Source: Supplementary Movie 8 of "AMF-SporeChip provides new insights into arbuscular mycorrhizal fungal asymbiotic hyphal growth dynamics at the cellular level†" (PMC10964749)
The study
The authors built a transparent PDMS-on-glass microfluidic device that traps spores of arbuscular mycorrhizal fungi and confines their hyphae to a thin layer (investigation zone about 10 µm high). They film spores germinating and hyphae growing without a host plant, among micron-sized obstacles.

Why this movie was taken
It belongs to the set examining how hyphae behave towards one another in the device. The fungus is Rhizophagus irregularis strain MUCL 43194, in liquid medium lacking sucrose. Spores were loaded with pieces of attached (subtending) hypha; the cut ends of such hyphal remnants are where germination usually occurs. Single panel, phase contrast, no fluorescent marker; the authors describe hyphae filled with cellular contents as phase-bright and emptied ones as phase-dark. One image every 20 min for 83 h 40 min; the printed clock is hh:mm:ss. Scale bar 50 µm.

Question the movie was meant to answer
How do the hyphae in this field grow and behave in relation to one another over time, and does the appearance of their contents change?

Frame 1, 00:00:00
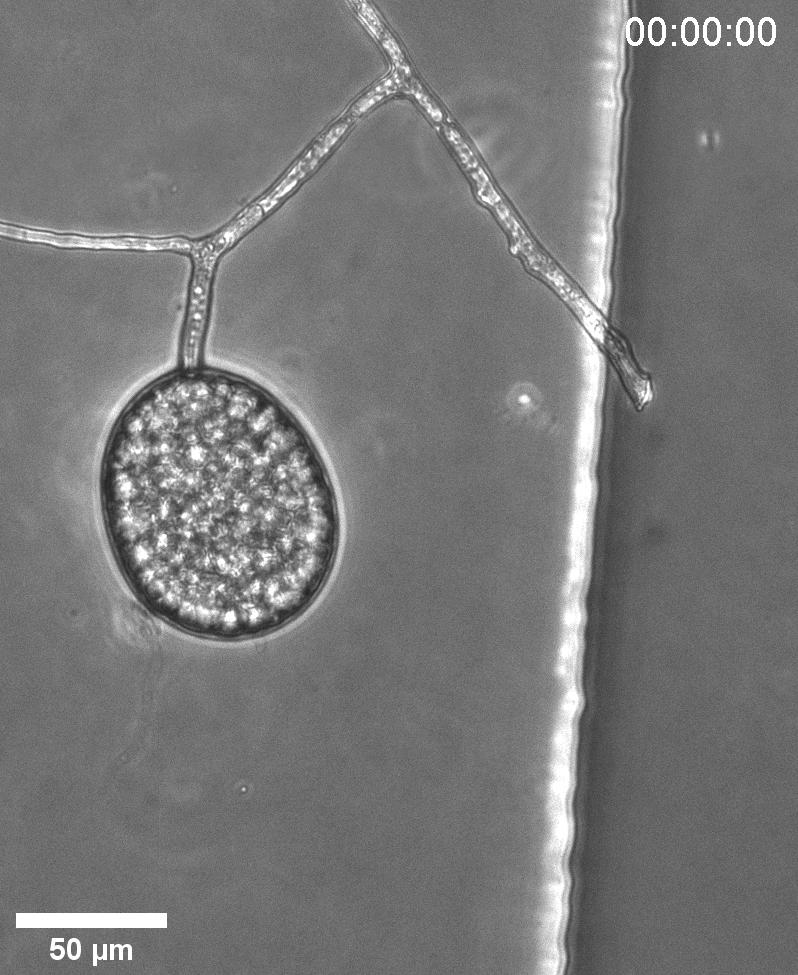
The system is a single spore of Rhizophagus irregularis still joined to a piece of the hypha that made it. The spore is a thick-walled, multinucleate cell, about 80 by 90 µm, packed with refractile globules that are most likely storage lipid. AM fungi are known to lack their own cytosolic fatty acid synthase, so without a host, growth must run largely on this reserve. Hyphae of this fungus are mostly aseptate, so nuclei, lipid and organelles can stream between the spore and its branches. Growth occurs at the tips, and older parts can be emptied and walled off by septa.

The spore itself appears well stocked and has sent out no germ tube. Its subtending hypha holds a row of droplets and forks into a smoother branch leaving the field and a granular one. That one meets another hypha, which runs out of view one way and ends in a ragged stump at the chamber edge the other way. The stump is probably a cut end, and its last stretch looks darker, so it may be partly emptied. A thin phase-bright cap closes its mouth, however, which could be a sealing plug or the first sign of a new tip. Most hyphae remain phase-bright, hence filled, though a still image cannot show whether contents are moving. The movie will test where regrowth starts, how new hyphae treat existing ones, and whether contents are withdrawn.

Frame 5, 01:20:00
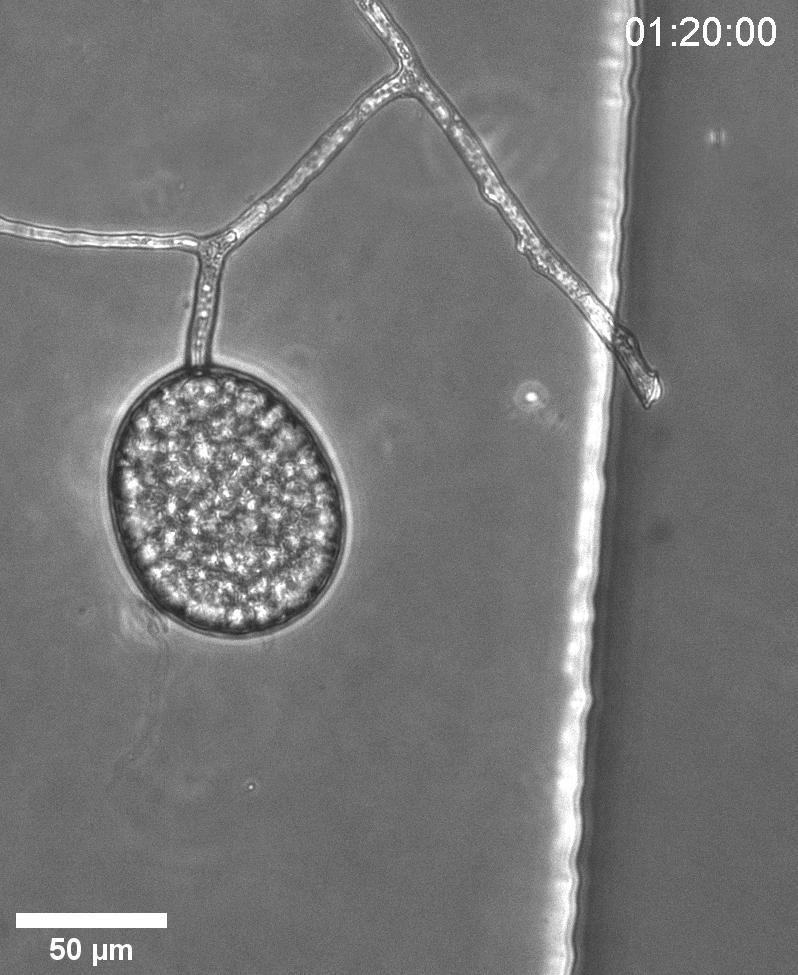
The fungus may already be regrowing at its cut end, though barely. The phase-bright cap on the stump bulges about half a micrometre further outward after 80 minutes, while no germ tube emerges from the spore or its subtending hypha. After injury, R. irregularis is known to form a septum within about three hours and then to push new tips through it [PMC7989550], so a slowly bulging cap would fit a sealed end starting to germinate. A gain this small is close to the measuring limit.

The hyphal contents look rearranged. Droplets in the subtending hypha sit at different spacings, and bright patches in the granular branch are redistributed, while the hyphae stay phase-bright overall. This fits living cytoplasm moving its lipid and organelles, although 20-minute sampling cannot give direction or speed, and slight focus changes could contribute. The spore remains densely packed, with no visible depletion of its reserve.

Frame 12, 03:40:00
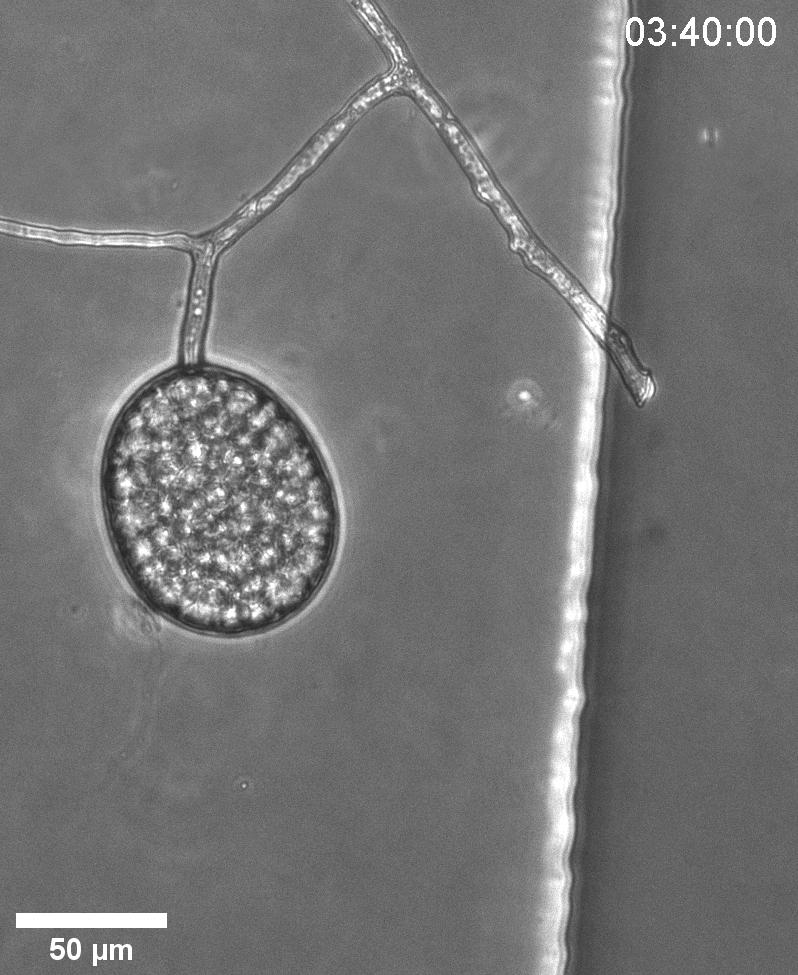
The fungus shows no germ tube at the spore, its subtending hypha or the branches after nearly four hours, but the cap on the stump is becoming a rounded bud. Its edge now stands roughly 0.8 µm further out than at the start and stays phase-bright, so the cut end looks like a slow germination site rather than an inert, sealed one. At a few tenths of a micrometre per hour or less, tip extension has hardly begun.

The reserve looks intact. The spore keeps its size and remains packed with globules, and the coarse pattern of bright patches persists while fine grains vary from image to image, so there is no sign of bulk lipid export.

Inside the hyphae, small-scale rearrangement continues. Droplets in the subtending hypha have changed spacing again, with a few now grouped midway along it, and granules in the branches are redistributed without any segment emptying. This weakly supports living, mobile cytoplasm, though passive jostling or slight refocusing could do the same. Behind the bud, the stump's end stays darker, with no filled cytoplasm seen advancing into it.

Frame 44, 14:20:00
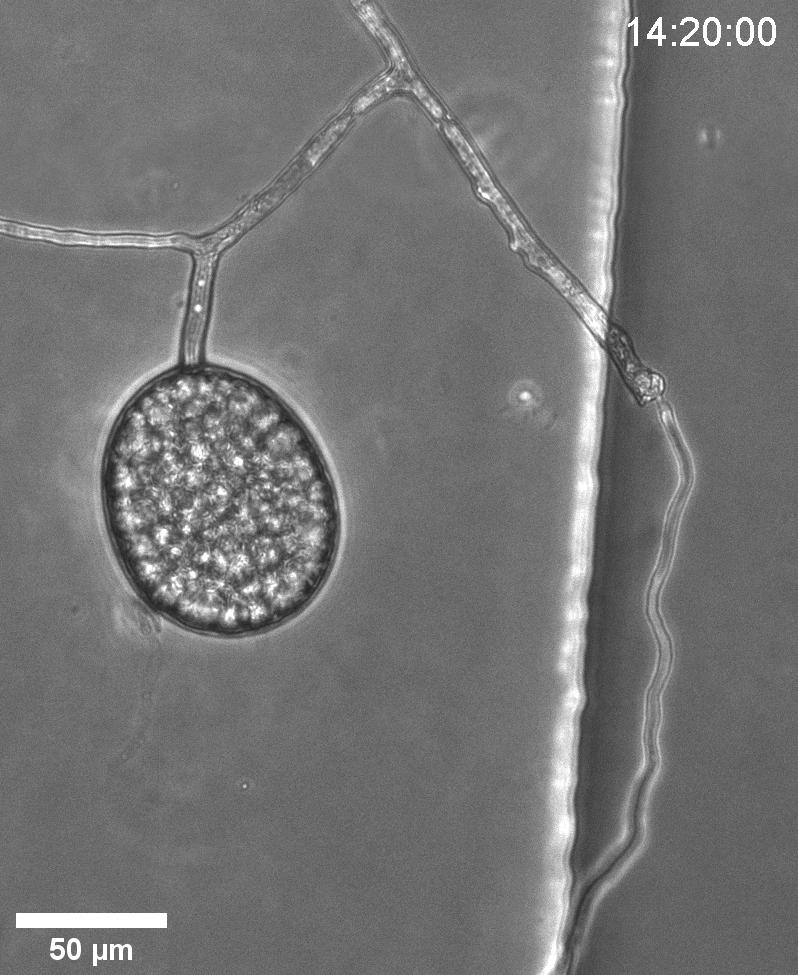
The fungus brings two growing ends together. The stump's phase-bright bud keeps swelling and stands about 3.5 µm further out than at the start. Meanwhile a runner hypha enters along the chamber wall at about 10:20, and its tip advances in a wavy path at roughly 50–55 µm/h. Between 13:20 and 13:40 the runner's last 20–25 µm curves back toward the bud and touches its flank. This suggests homing between tips, though one encounter cannot exclude chance. The runner's origin is out of view, so it could belong to another spore or to another branch of this mycelium.

The contact changes both partners quickly. The bud stops enlarging. At 14:00 the runner's end is narrowed and bright, and by 14:20 the bud has turned from smooth to granular, with new granules in the formerly darker stump end. Fusion of the two tips, with cytoplasm rearranging across the contact, would explain this, but no open pore is resolved and contact alone might trigger it.

The spore stays packed, while the branch nearest its fork has become duller, suggesting contents have shifted. The runner's shaft also looks less bright than at 12:40.

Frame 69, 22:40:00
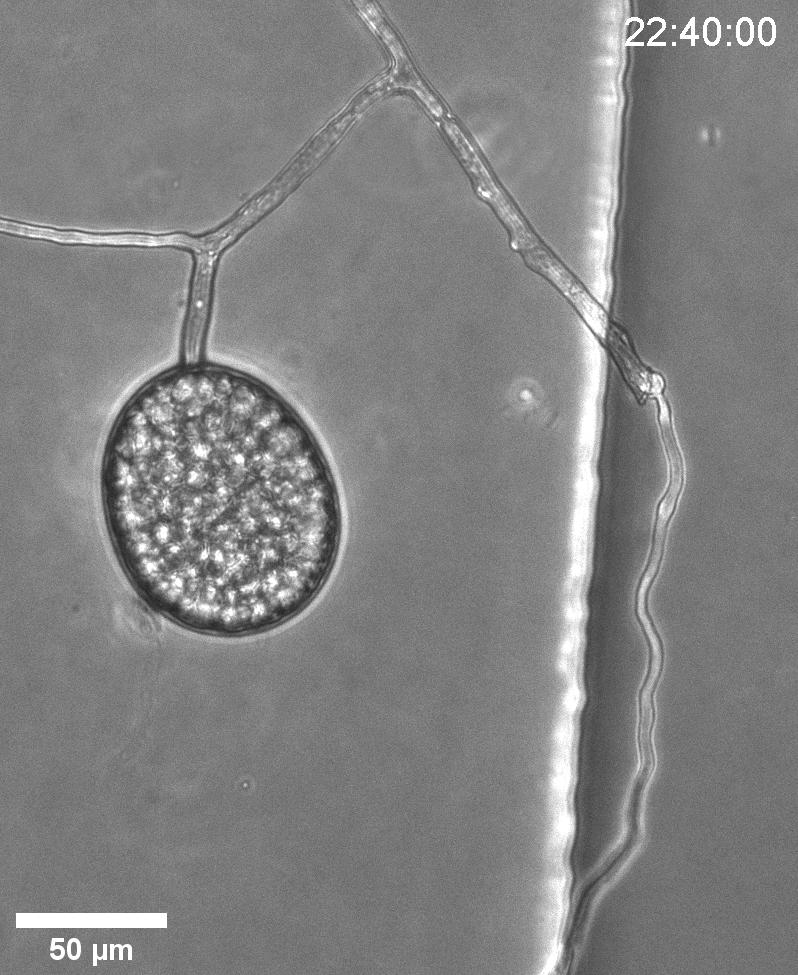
The fungus has stopped extending here and is instead redistributing its contents. No tip emerges from the spore or any branch, the stump's bud has not enlarged since contact, and the runner is joined to it by a narrow neck. Just after contact, at about 14:40, the runner's bright contents briefly stopped a few micrometres short of the bud; by 15:00 they reached it again and have done so since. Mutual growth arrest and a lasting join fit fusion of the two tips, known between hyphae of the same AM strain, but no open pore is resolved.

Over these hours the runner's shaft becomes phase-bright again, reversing the dulling noted earlier. Dense contents in the spore's granular branch retreat step by step from the fork toward the junction with the stump hypha, leaving finely granular grey cytoplasm behind. Cytoplasm passing from the old network into the runner would fit both changes, although the runner could equally be refilled from its unseen origin. Lengthwise strands appear in the stump end behind the bud.

The subtending hypha has lost one of its two large droplets from view, but the spore stays packed, so any export from its reserve is small. The runner's slight sideways shift suggests it is only loosely anchored.

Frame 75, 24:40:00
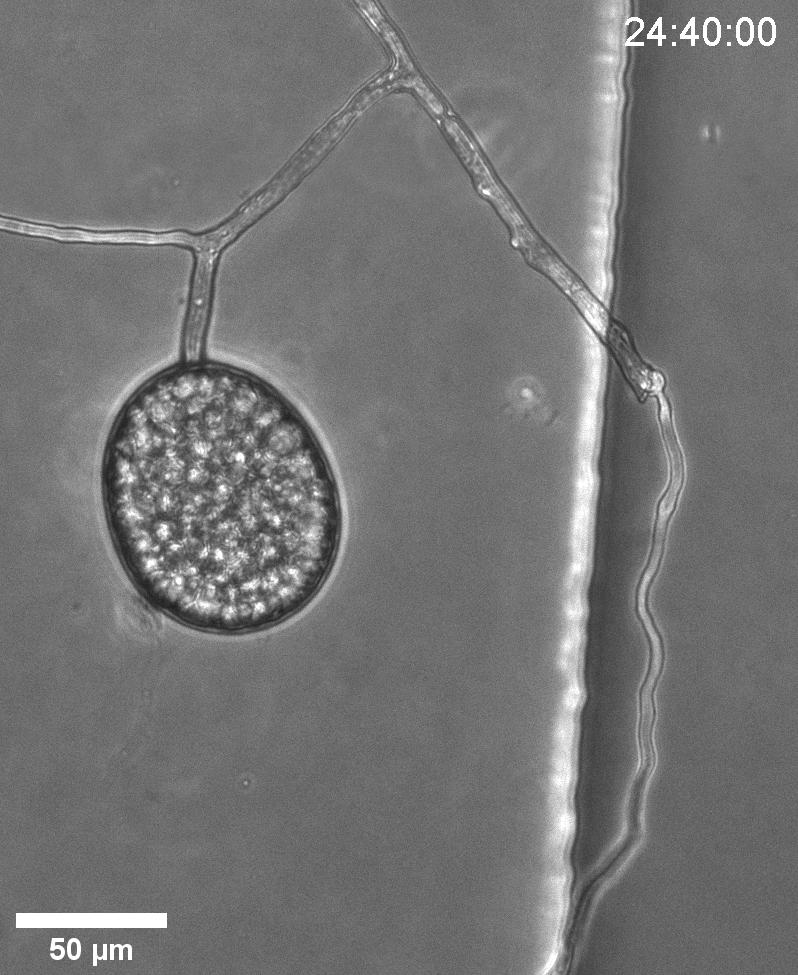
The fungus is in a plateau: no hypha extends and no new branch or germ tube appears over these two hours, and the runner stays joined to the stump's bud. Its shaft stays phase-bright, so the refilling noted earlier has held, but nothing here shows whether the supply comes through the stump or from the runner's unseen origin.

The spore does not appear to be exporting its reserve in bulk. Its globules remain densely packed, with only fine changes in their pattern, and the remaining droplet in the subtending hypha stays almost exactly in place throughout. A droplet carried by sustained flow should have moved, although one lodged against the wall could stay still while smaller particles pass.

In the stump hypha, granules shift modestly and the lengthwise strands behind the bud persist. Such strands would fit tracks of organelles in living cytoplasm supplying a fused tip, but they show no movement that would tell flow from standing structure.

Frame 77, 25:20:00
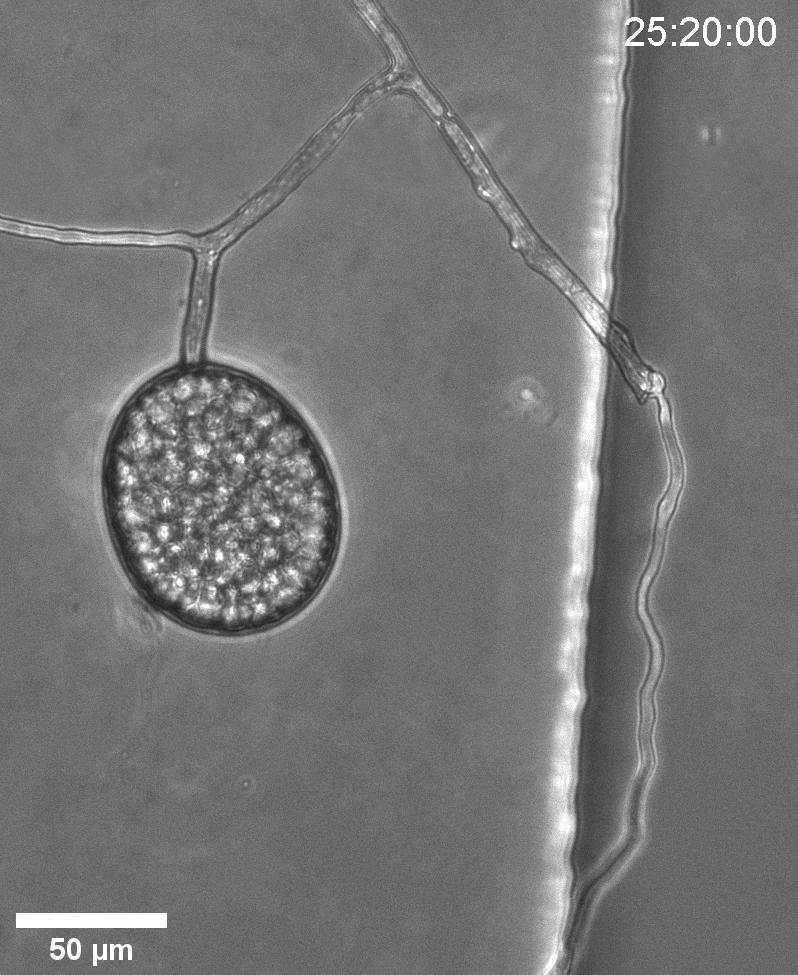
The fungus stays in its plateau. Over these 40 minutes no tip emerges from the spore, its subtending hypha, the branches or the stump, and the runner keeps the same course and phase-bright shaft up to the stump mouth. This shows that whatever joined or plugged the two hyphae is stable on this timescale, but not whether cytoplasm passes between them.

Within the spore, the large globules mostly keep their places while the fine bright texture between them changes from image to image. That could be small movements of lipid and cytoplasm in a living spore, though slight refocusing through such a densely packed, refractile cell would look much the same. The single droplet in the subtending hypha again holds its position, so there is still no sign of bulk export from the reserve. Grains in the stump hypha and the branch near the fork shift only slightly, with no segment emptying or refilling.

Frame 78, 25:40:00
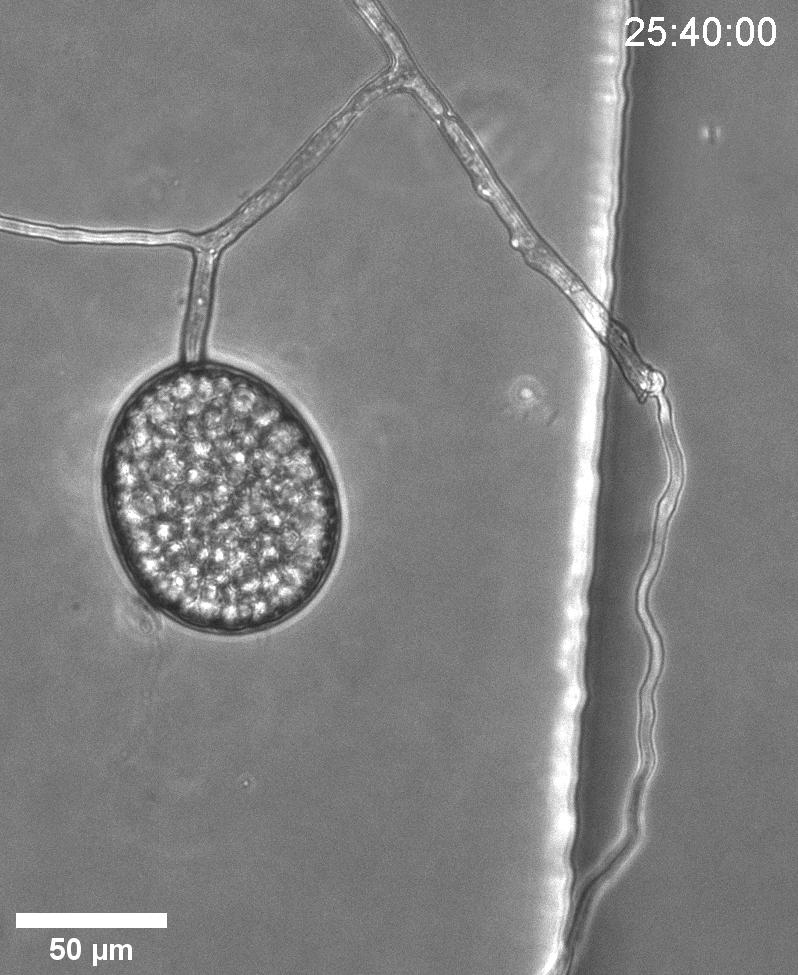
The fungus remains in its plateau, with no visible growth in these 20 minutes: no new tip appears on the spore, the branches or the stump, and the runner keeps its course and phase-bright shaft into the stump mouth. Its junction with the old hypha therefore still holds, with no new evidence for or against cytoplasm passing through it.

The spore retains its dense store of globules, probably lipid. Many of the larger ones can be matched between the two times, while the finer texture between them differs and the globules look slightly crisper overall. A change across the whole spore like this is more likely a small focus shift than lipid being mobilised. The droplet in the subtending hypha has not moved, so there is again no sign of sustained bulk flow out of the spore, although slow transport of particles too small to resolve remains possible.

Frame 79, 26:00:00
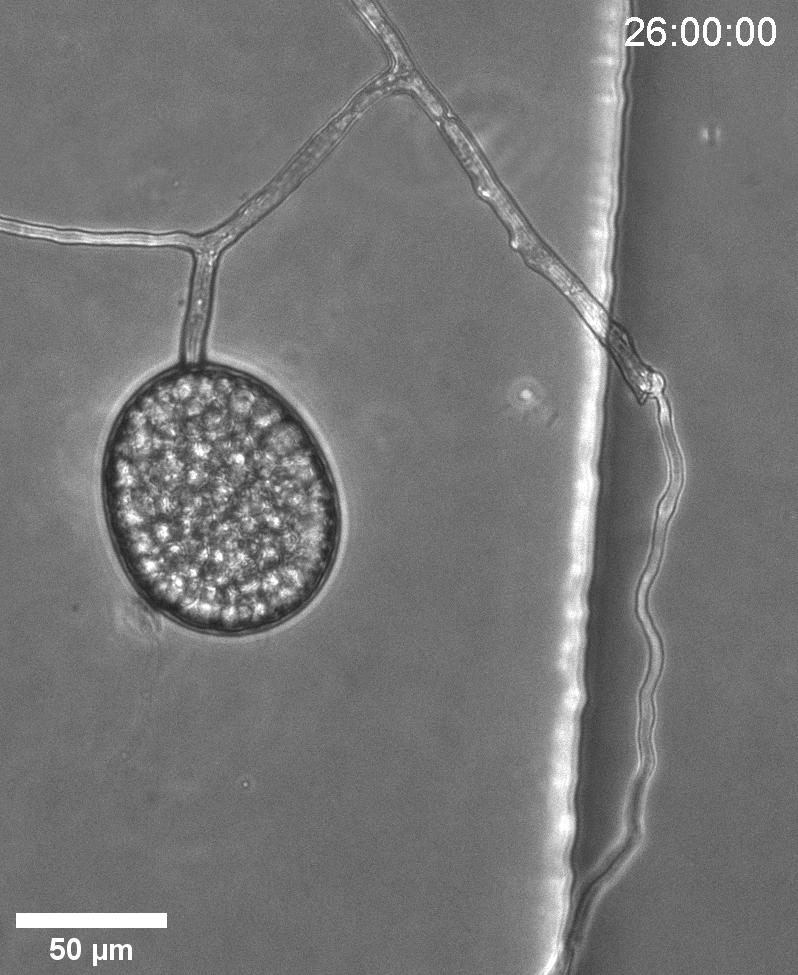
The fungus did not visibly grow in these 20 minutes. No tip leaves the spore, its subtending hypha, the branches or the stump, and the runner keeps its course and phase-bright shaft into the stump mouth, so the plateau and the stable contact both persist.

The spore's globules look slightly softer and duller, reversing the crisper look of the previous interval, yet most of the larger ones can be matched one to one and the spore keeps its outline. A change that comes and goes across the whole cell supports the focus explanation over mobilisation of the probable lipid store.

The subtending hypha still holds its droplet in place, while the faint grains and lengthwise streaks around it and at the fork differ slightly. Small particles may be moving past a lodged droplet, but this difference is too slight to separate from refocusing, and no segment fills or empties.

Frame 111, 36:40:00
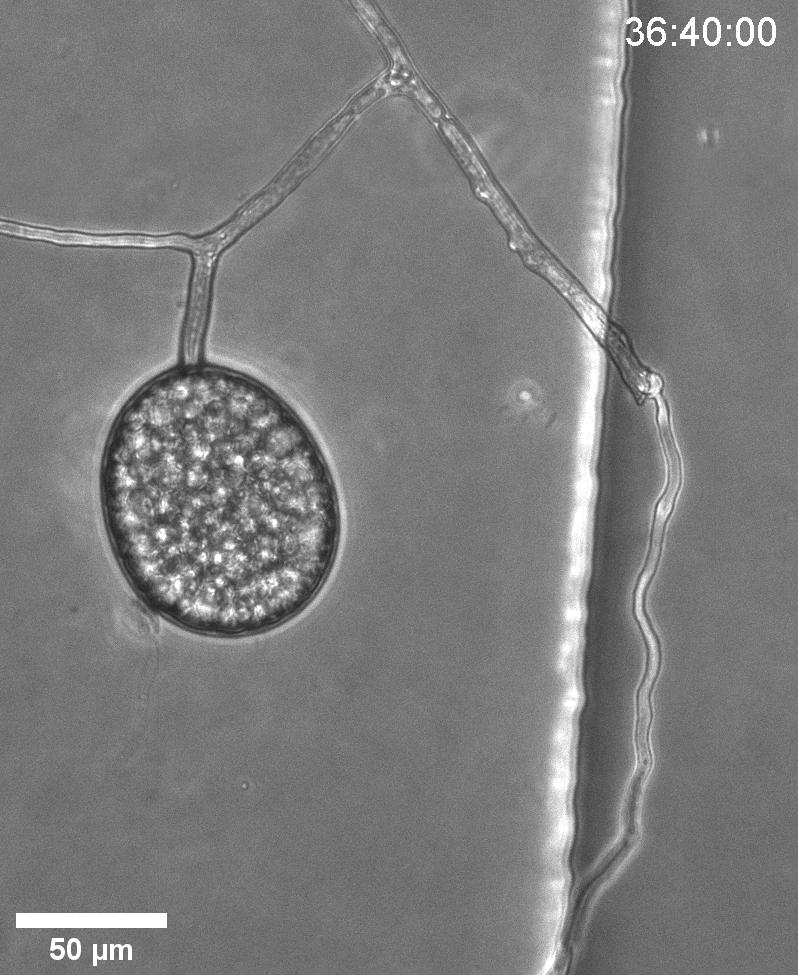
The fungus remains in its growth plateau for another 10 h 40 min, but its contents are still being rearranged. The clearest change is where the spore's granular branch meets the stump hypha. A small cluster of round, dark-rimmed bodies, each a few micrometres across, appears there from about 29:40 and is still present at 36:40. These are probably lipid droplets or vacuoles caught where cytoplasm converges. Persistence over several hours argues against a passing focus change, but where they came from cannot be seen.

The droplet in the subtending hypha, in place for many hours, fades. Small spots are seen at changing heights along the hypha, and by 36:40 no distinct droplet remains. It has probably been released, split or consumed, so this hypha still carries some traffic. The spore keeps its size and most of its larger globules, with only gradual changes in fine texture, so any export from its reserve is small.

No tip emerges from the spore, branches or stump. The runner keeps its course to the stump's bud and has no clearly emptied segment, so the contact remains stable, with cytoplasmic continuity still unproven.

